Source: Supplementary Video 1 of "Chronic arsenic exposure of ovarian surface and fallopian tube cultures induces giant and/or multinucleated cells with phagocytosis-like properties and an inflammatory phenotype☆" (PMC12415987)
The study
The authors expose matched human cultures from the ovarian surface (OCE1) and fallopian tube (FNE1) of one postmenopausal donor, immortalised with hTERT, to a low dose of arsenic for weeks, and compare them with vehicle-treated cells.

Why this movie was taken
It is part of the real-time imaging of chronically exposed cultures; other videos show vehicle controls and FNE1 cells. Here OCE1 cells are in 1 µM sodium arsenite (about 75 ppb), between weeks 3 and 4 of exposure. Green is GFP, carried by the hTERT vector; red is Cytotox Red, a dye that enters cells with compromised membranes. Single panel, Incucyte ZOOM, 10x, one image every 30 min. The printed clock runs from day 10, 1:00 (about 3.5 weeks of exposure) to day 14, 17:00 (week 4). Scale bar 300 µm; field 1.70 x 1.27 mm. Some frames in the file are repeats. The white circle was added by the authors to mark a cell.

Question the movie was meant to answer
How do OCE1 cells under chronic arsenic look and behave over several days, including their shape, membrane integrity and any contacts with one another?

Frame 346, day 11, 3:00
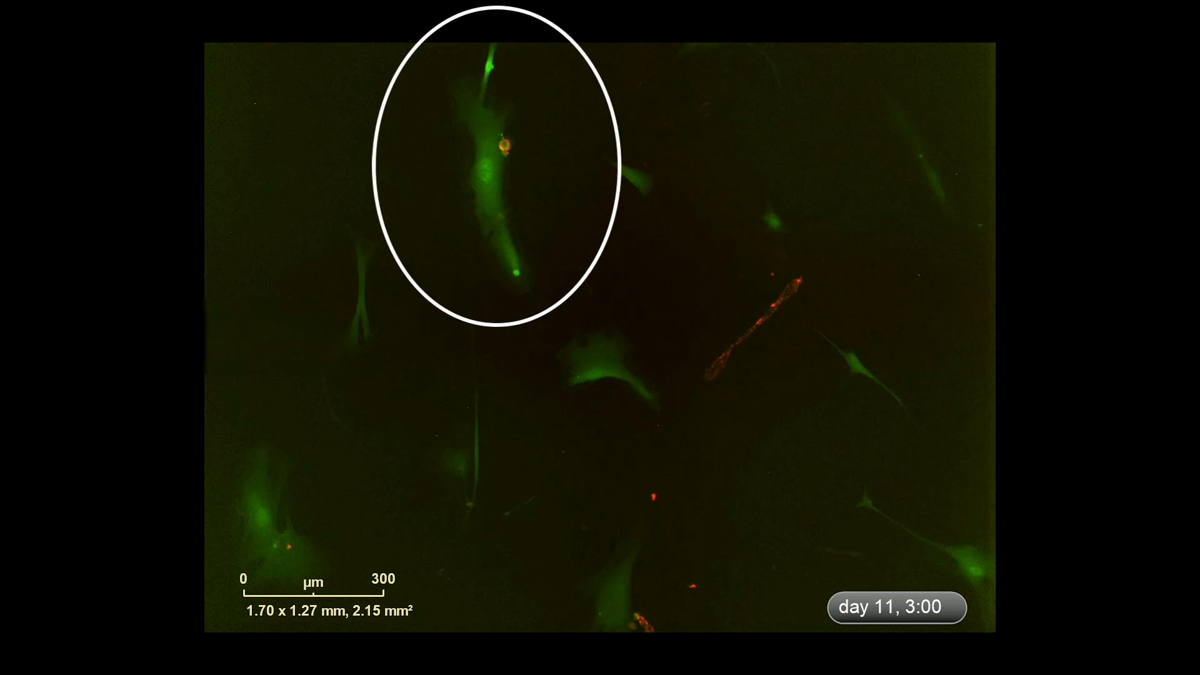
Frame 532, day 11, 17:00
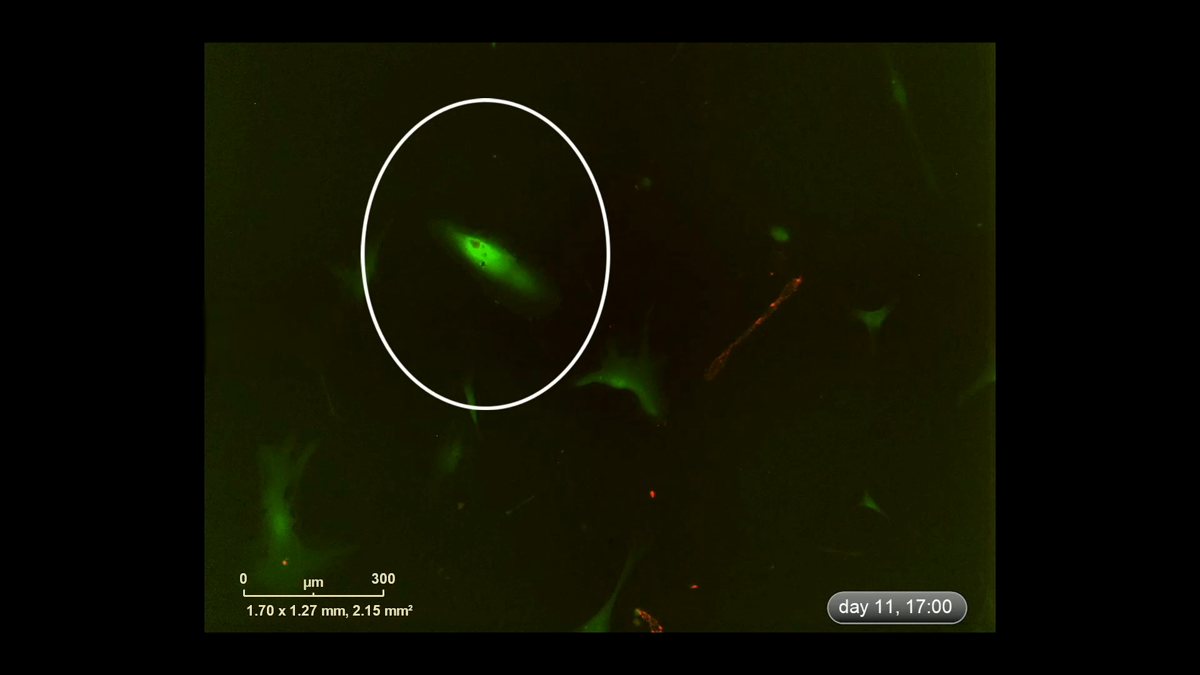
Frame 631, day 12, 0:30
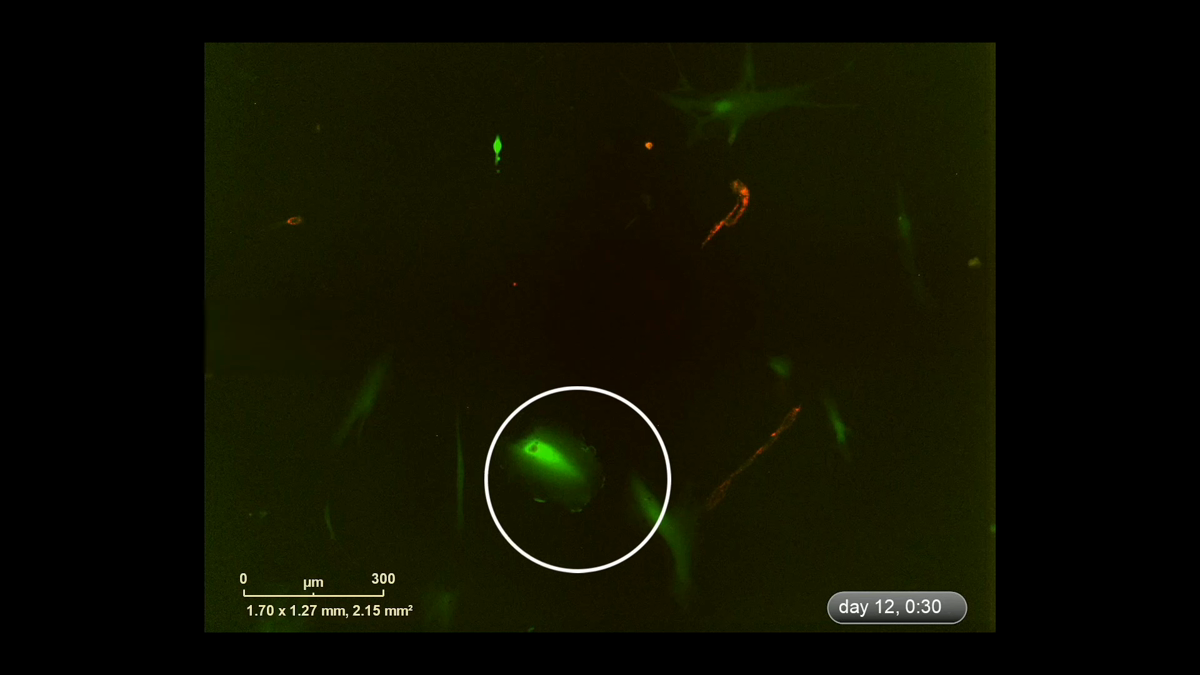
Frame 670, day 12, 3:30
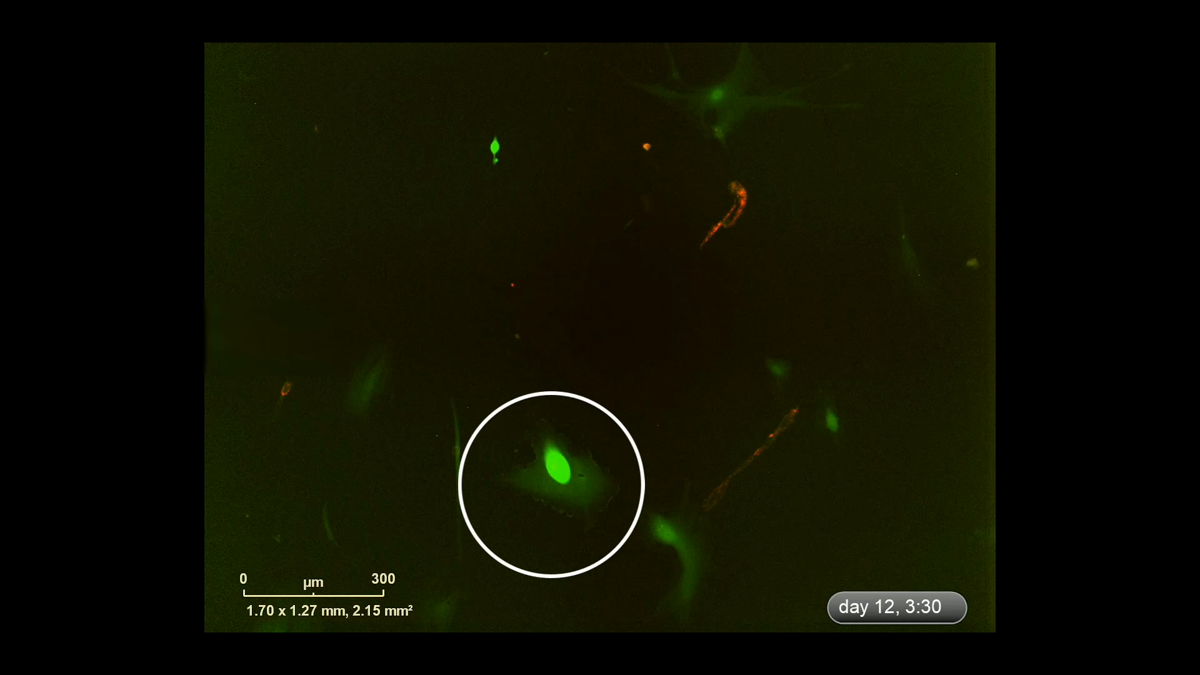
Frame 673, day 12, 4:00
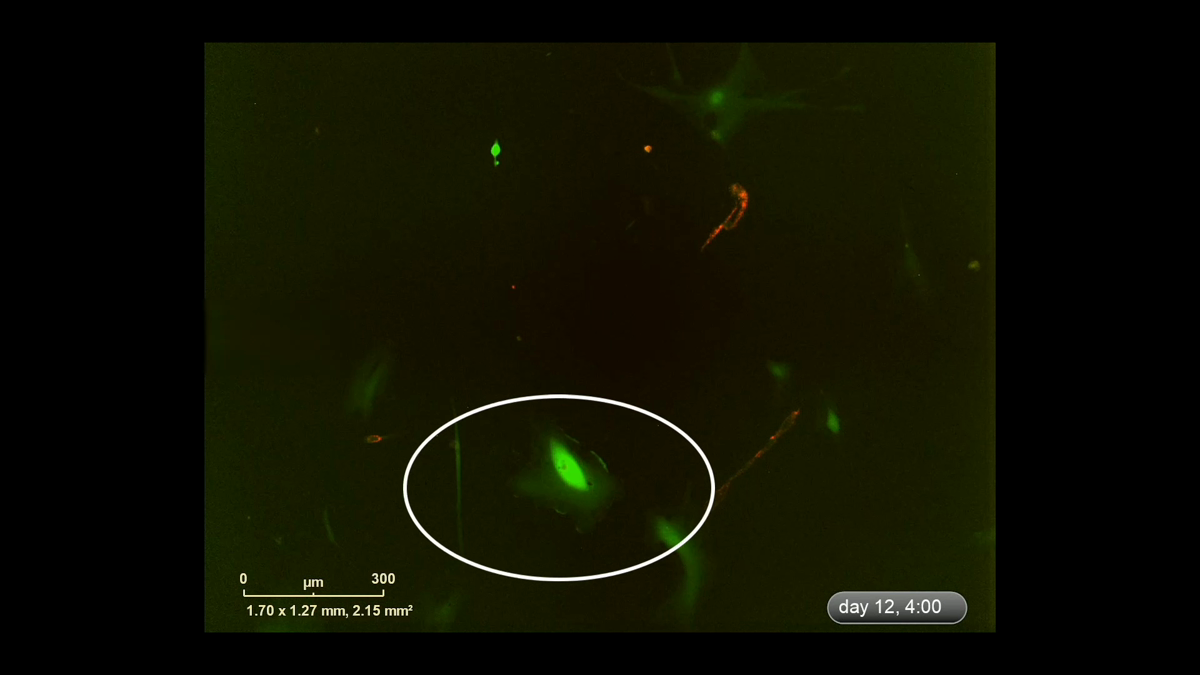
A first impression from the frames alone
A giant, motile, epithelial-derived cell appears to engulf dead cell material into a GFP-free vacuole and stays intact. Frames: a GFP-rich rim rises around the clump from about day 11, 6:30. The clump moves to the cell's midline and by 10:00 lies in a sharp GFP-free cavity 30-40 µm wide. The cavity then travels with the crawling cell, which keeps its GFP and takes up no dye across its cytoplasm. Known: non-professional phagocytes, including epithelial and mesothelial cells, can clear dead neighbours, and therapy-induced senescent cells have been reported to engulf neighbours. Inference: an ovarian surface cell that survived weeks of arsenite may act as a large-cargo phagocyte. A deep surface fold remains the main alternative. The background mentions neither engulfment nor cannibalism.

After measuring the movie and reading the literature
Giant ovarian-surface cell swallows a dead-cell clump
In one movie a very large arsenic-treated ovarian-surface cell wraps around a dead, dye-stained clump and carries it in a cavity for about 15 hours while staying intact, which the paper's own title, text and video legend already report.

Not testable here, and needed: proof that the pocket is sealed, proof of digestion, the lineage of the eater, and uptake per encounter at matched debris. Within those limits the event is real, for one cell and one clump.

A giant GFP-positive cell, about 3.5 weeks into arsenite, lies beside a clump already stained by the death dye. Over about seven hours the clump moves from the cell's edge onto its body, and from about day 11, 9:30 it sits inside a bright GFP ring. The ring is closed at every angle in 6 of 8 later samples. The inclusion travels with the crawling cell, crosses a stage jump, and is last clear near day 12, 1:00. The cell shows no diffuse red and crawls on for two more days. 'GFP-free' overstates it: gaps beside the clump are near background, but the centre is not.

The first reader missed that the clump's red fades by about 82% after enclosure, measured against equally bright cytoplasm of the same cell, while seven stationary red objects stay at 77-106% of their level. This favours a closed, changing compartment over a clump on the surface. A second arsenic OCE1 movie shows a similar enclosure, but its pocket starts as an open cleft and free debris nearby fades too, so it does not cleanly repeat the fading. Phagocytosis is the best reading, about 85%; a deep fold remains.

Enclosure is clear in 2 of 3 arsenic movies and only suggestive in the FNE1 movie. The link to arsenic is weaker. One vehicle cell probably carries red grains inside its outline for hours, and vehicle fields hold less debris, particularly FNE1. All 5 sampled frames of one OCE1 vehicle movie match the other pixel for pixel, so over that stretch the two controls are one field.

The main claim is not new. The paper's title, abstract, Results, Discussion, model figure and the legend of this movie all say that giant cells engulf apoptotic remnants. Figures 1 and 2 do not measure it. Outside the paper, normal human lines engulf dead neighbours (PMC7864402) and senescent tumour cells engulf and degrade neighbours over hours (PMC9632905). 'Epithelial-derived' is not established: the authors describe mixed cultures and a higher macrophage transcript score under arsenic.

Verdict: observation confirmed, engulfment well supported for this cell, arsenic effect and epithelial identity not shown, already in the source paper.

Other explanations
1) Deep surface fold, or clump on top of the cell, about 12%. For: no z-data; near-background gaps at frames 439-451; incomplete ring at 439 and 481; cleft-like pocket in Video 3. Against: closed ring in 6 of 8 samples, cargo dims after enclosure, stays with the cell through spreading and contraction. 2) Entosis or live-cell entry, under 2%: the clump is dye-positive before contact. 3) The void is the nucleus or a self-made vacuole, under 2%: the nucleus is visible separately at frames 343-427 and the clump can be followed into the void. Small extra vacuoles at 520-577 are of unknown origin. 4) Focus, splice or drift artefact, under 1%: the stage jump comes after uptake and the inclusion crosses it. 5) The eater is macrophage-like rather than epithelial: not excluded; the authors call the cultures heterogeneous and plot a raised macrophage transcript score. 6) Arsenic raises engulfing capacity, versus simply more debris and bigger eaters: the second is enough for what the movies show.

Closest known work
PMC12415987 (source, opened): same cell, same conclusion. Nearest other paper, PMC7864402 (opened in passages): normal human epithelial and mesenchymal lines engulf homotypic necrotic cells, almost 1 in 10 viable BEAS-2B within 4 h; no arsenic, no giant cells. PMC9632905 (opened in passages): doxorubicin-senescent MCF-7 and 4226 tumour cells engulf neighbours and degrade them over about 7 h, scored by IncuCyte; tumour cells and untreated, labelled prey. PMC10669708 (abstract only): senescent engulfing cells keep a seemingly empty vacuole for hours. PMC5790054, PMC7448217, PMC5712531 (abstracts only): epithelial clearance of apoptotic cells. Left as new beyond the source paper: only the timed loss of dye from one enclosed clump, which is expected if engulfed material is degraded.

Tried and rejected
A fixed bleed factor (0.43 x GFP) over-corrected at high GFP and gave negative cargo values; replaced by a same-GFP cytoplasm curve. The red rod as a fading control failed because its mask was empty; replaced by seven stationary red objects, one of which drops at the single frame 439, together with another. Clump tracking is unreliable after about frame 475 and wrong from about 595. No sign that Videos 1 and 3 share a field (best r 0.30 for one Video 1 frame). Falling red object counts in arsenic movies (Video 3: 21 to 3; Video 5: 72 to 26) mix uptake, fading and detachment and were not used as an uptake rate; the fading of free debris in Video 3 shows why.

